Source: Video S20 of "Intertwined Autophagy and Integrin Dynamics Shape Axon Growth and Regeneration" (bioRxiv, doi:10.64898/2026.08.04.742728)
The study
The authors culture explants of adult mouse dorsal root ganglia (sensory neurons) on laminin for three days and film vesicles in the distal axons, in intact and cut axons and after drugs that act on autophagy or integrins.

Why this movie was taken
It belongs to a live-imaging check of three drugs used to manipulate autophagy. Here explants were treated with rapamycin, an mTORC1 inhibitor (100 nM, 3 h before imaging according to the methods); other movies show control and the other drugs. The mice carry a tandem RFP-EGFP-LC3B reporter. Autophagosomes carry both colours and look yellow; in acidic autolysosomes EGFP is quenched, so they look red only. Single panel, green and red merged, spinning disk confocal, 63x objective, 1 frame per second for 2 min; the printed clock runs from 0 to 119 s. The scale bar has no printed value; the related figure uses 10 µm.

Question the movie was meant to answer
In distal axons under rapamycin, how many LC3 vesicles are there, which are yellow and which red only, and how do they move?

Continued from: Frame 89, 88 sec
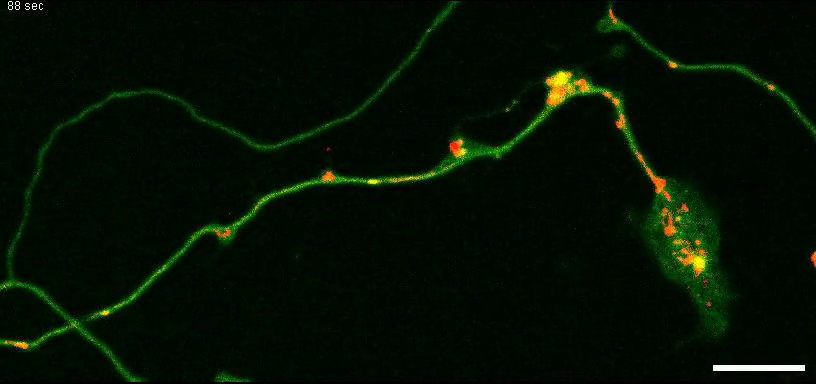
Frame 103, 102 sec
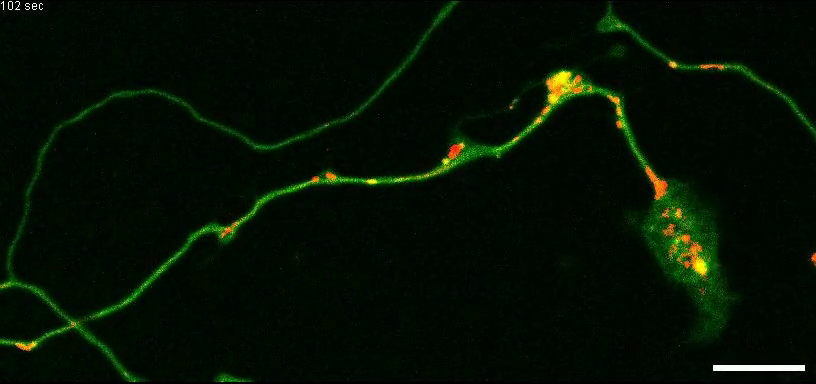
Opposing transport now loads both ends of the distal shaft. RFP-rich vesicles still run toward the probable cone at about 0.8 µm/s (if the bar is 10 µm) as far as the proximal swelling, which from 97 s releases a dual-labelled vesicle that creeps about 1 µm cellward. At the same time several puncta line up just cellward of the packed mass. The mass has probably shed them, the leader moving about 3 µm farther by 100 s, although arrival from the swelling is possible.

Near the field edge, the dual-labelled vesicle crosses the intersection cellward at about 0.7 µm/s and joins the RFP-rich pair by 102 s; docking, overlap and fusion remain indistinguishable.

The neck queue compacts by 93 s. RFP-rich signal just inside detaches and probably moves deeper, supporting entry, but a substantial body persists at the neck, so the long-stationary vesicle may never have entered at 88 s.

On the neighbouring axon, one vesicle leaves its varicosity at 97-98 s and runs at nearly 3 µm/s past a paused one, which stays put, at 100 s. By 102 s it meets another coming the other way at about 1 µm/s; its own fast movement during the exposure makes the streak between them.

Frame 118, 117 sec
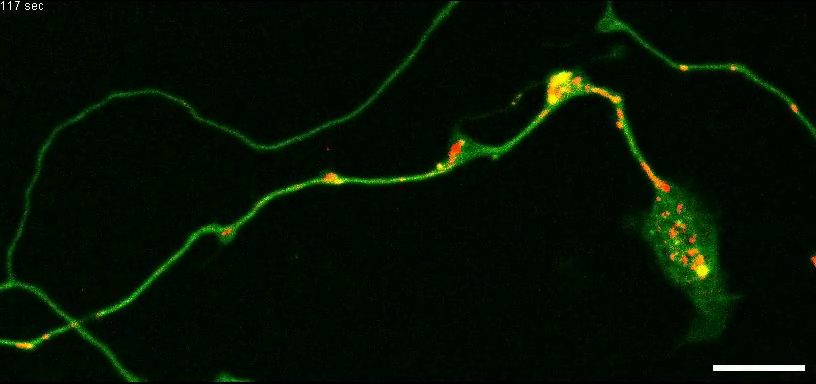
Inward transport, probably by dynein, now gathers LC3 vesicles at the swellings. A dual-labelled vesicle drifts cellward at about 0.4 µm/s (if the bar is 10 µm) and reaches the paused RFP-rich puncta in mid-shaft. By 112 s they form one compact cluster, through docking, overlap or fusion. An RFP-rich vesicle from the row cellward of the packed mass apparently enters the proximal swelling by 110 s, strengthening the case that the mass shed that row.

Near the field edge, the dual-labelled vesicle leaves the RFP-rich pair at 109-110 s, runs nearly 3 µm outward by 112 s, then returns by 115 s, so their joining was docking or overlap, not fusion.

The neck queue probably releases vesicles cellward too. Signal between neck and bend at 107 s shifts back to the puncta past the bend by 112 s, and a chain then builds toward the packed mass. The queue narrows, and a small RFP-rich punctum appears just inside the cone from 114 s, possibly an entry.

On the neighbouring axon, the fast vesicle carries straight on at about 2.8 µm/s after the head-on meeting, while the two it passed remain nearly still. They passed without docking, probably on different microtubules.

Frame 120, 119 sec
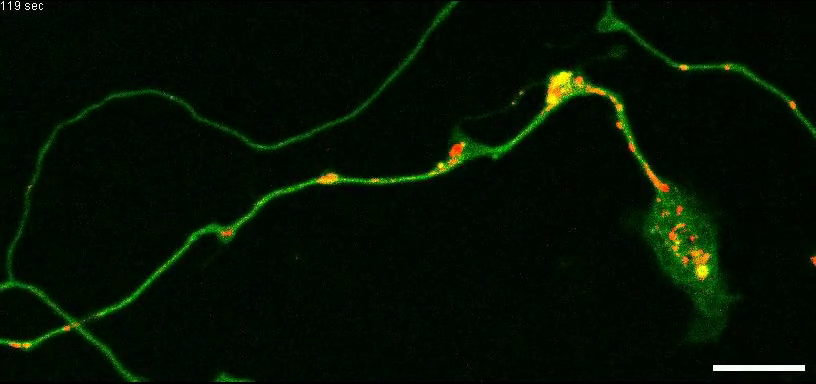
LC3 transport stays bidirectional to the end of the movie. On the neck side of the bend, one punctum of a close pair overlaps or passes its neighbour and lies about 2.7 µm nearer the cone by 119 s (if the bar is 10 µm). Alternatively, both stepped outward. Either way kinesin probably brings more cargo to the neck queue, which stays put. The small punctum just inside the cone also persists without moving deeper.

In mid-shaft, an RFP-rich vesicle runs cellward at about 1.6 µm/s toward the recently formed cluster, which itself creeps inward at about 0.3 µm/s, so it can move as a unit. Near the crossing, another vesicle runs outward at about 1.2 µm/s, while the body behind it resolves into two, again favouring docking or overlap over fusion.

Over two minutes, both dual-labelled and RFP-rich vesicles paused and travelled; RFP-rich ones clearly moved both ways. Crowding prevents a full count, and rapamycin's contribution needs the control.

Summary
Sensory axons carry LC3 organelles along microtubules, probably using kinesin outward and dynein cellward. Here transport ran both ways and was intermittent, at roughly 0.3-3 µm/s (if the bar is 10 µm). At 0 s, dual-labelled and RFP-dominant vesicles already occupied the shaft, its swellings and a terminal expansion, probably a growth cone. The thin-axon pair met by about 16 s and travelled together to the junction by 60 s, without proof of fusion. Signal left the cone neck cellward at 17-28 s; from 30 s, outward vesicles queued there. Some probably entered at 47-51 s and 61-66 s, while another turned back at 60-66 s. In the proximal shaft one inward vesicle reversed at 51 s and met its follower head-on at 54 s, then they separated; a dual-labelled one made a similar outward excursion at 109-115 s. Swellings released and collected vesicles, including a mid-shaft cluster formed by 112 s, but some vesicles ran through without stopping. A packed, largely dual-labelled mass stayed in its varicosity throughout, though vesicles left its cellward edge from about 22 s and again from 97 s. Traffic was still bidirectional at 119 s.

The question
Partly answered. Motion is the clearest result: vesicles pause, creep, reverse and run both ways, with RFP-rich ones clearly moving in both directions (11, 32, 41, 60-75 and 119 s). Number is only a minimum: roughly ten spots resolve along the main shaft at 0 s, plus a cluster in the cone, but the packed mass, neck queue and cone cannot be counted. Both classes are present at 0 s. Their proportions are unreliable. Between about 30 and 36 s the detectable RFP puncta in the field roughly double and the RFP-dominant share rises from about a fifth to over a half, while EGFP falls and an off-axon speck vanishes. So fast and synchronous a change is probably a focus or channel shift, not maturation, and it persists before easing slowly. One axon without a matched control cannot show an effect of rapamycin.

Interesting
1. RFP-dominant vesicles run outward as well as inward; one covered about 30 µm outward in 12 s. In other axons LC3 organelles are mostly carried cellward by dynein (PMC9768381), whereas LAMP1 vesicles move outward at about 1.5-1.7 µm/s (PMC7478246). Autolysosomes here may carry kinesin, perhaps supplying degradative capacity to the tip. I am confident of the motion, less so of acidity. Two-colour kymographs with LysoTracker or LAMP1, with EB3 comets to confirm polarity, would test this, as would kinesin-1 or kinesin-3 inhibition.

2. Vesicles queue at the cone neck, then some probably enter and others return. The neck may be a sorting point where microtubule organisation changes. The queue is clear; entry is moderately certain. Photoactivating queued vesicles and labelling microtubules and actin would show their fates.

3. The varicosity mass stays largely dual-labelled yet probably sheds vesicles. It could be a depot of poorly acidified autophagosomes or a site of local stalling; an aggregate is not excluded. Confidence is low to moderate. Correlative electron microscopy, p62 and LAMP1 staining, photobleaching recovery and comparison with untreated axons would distinguish these.

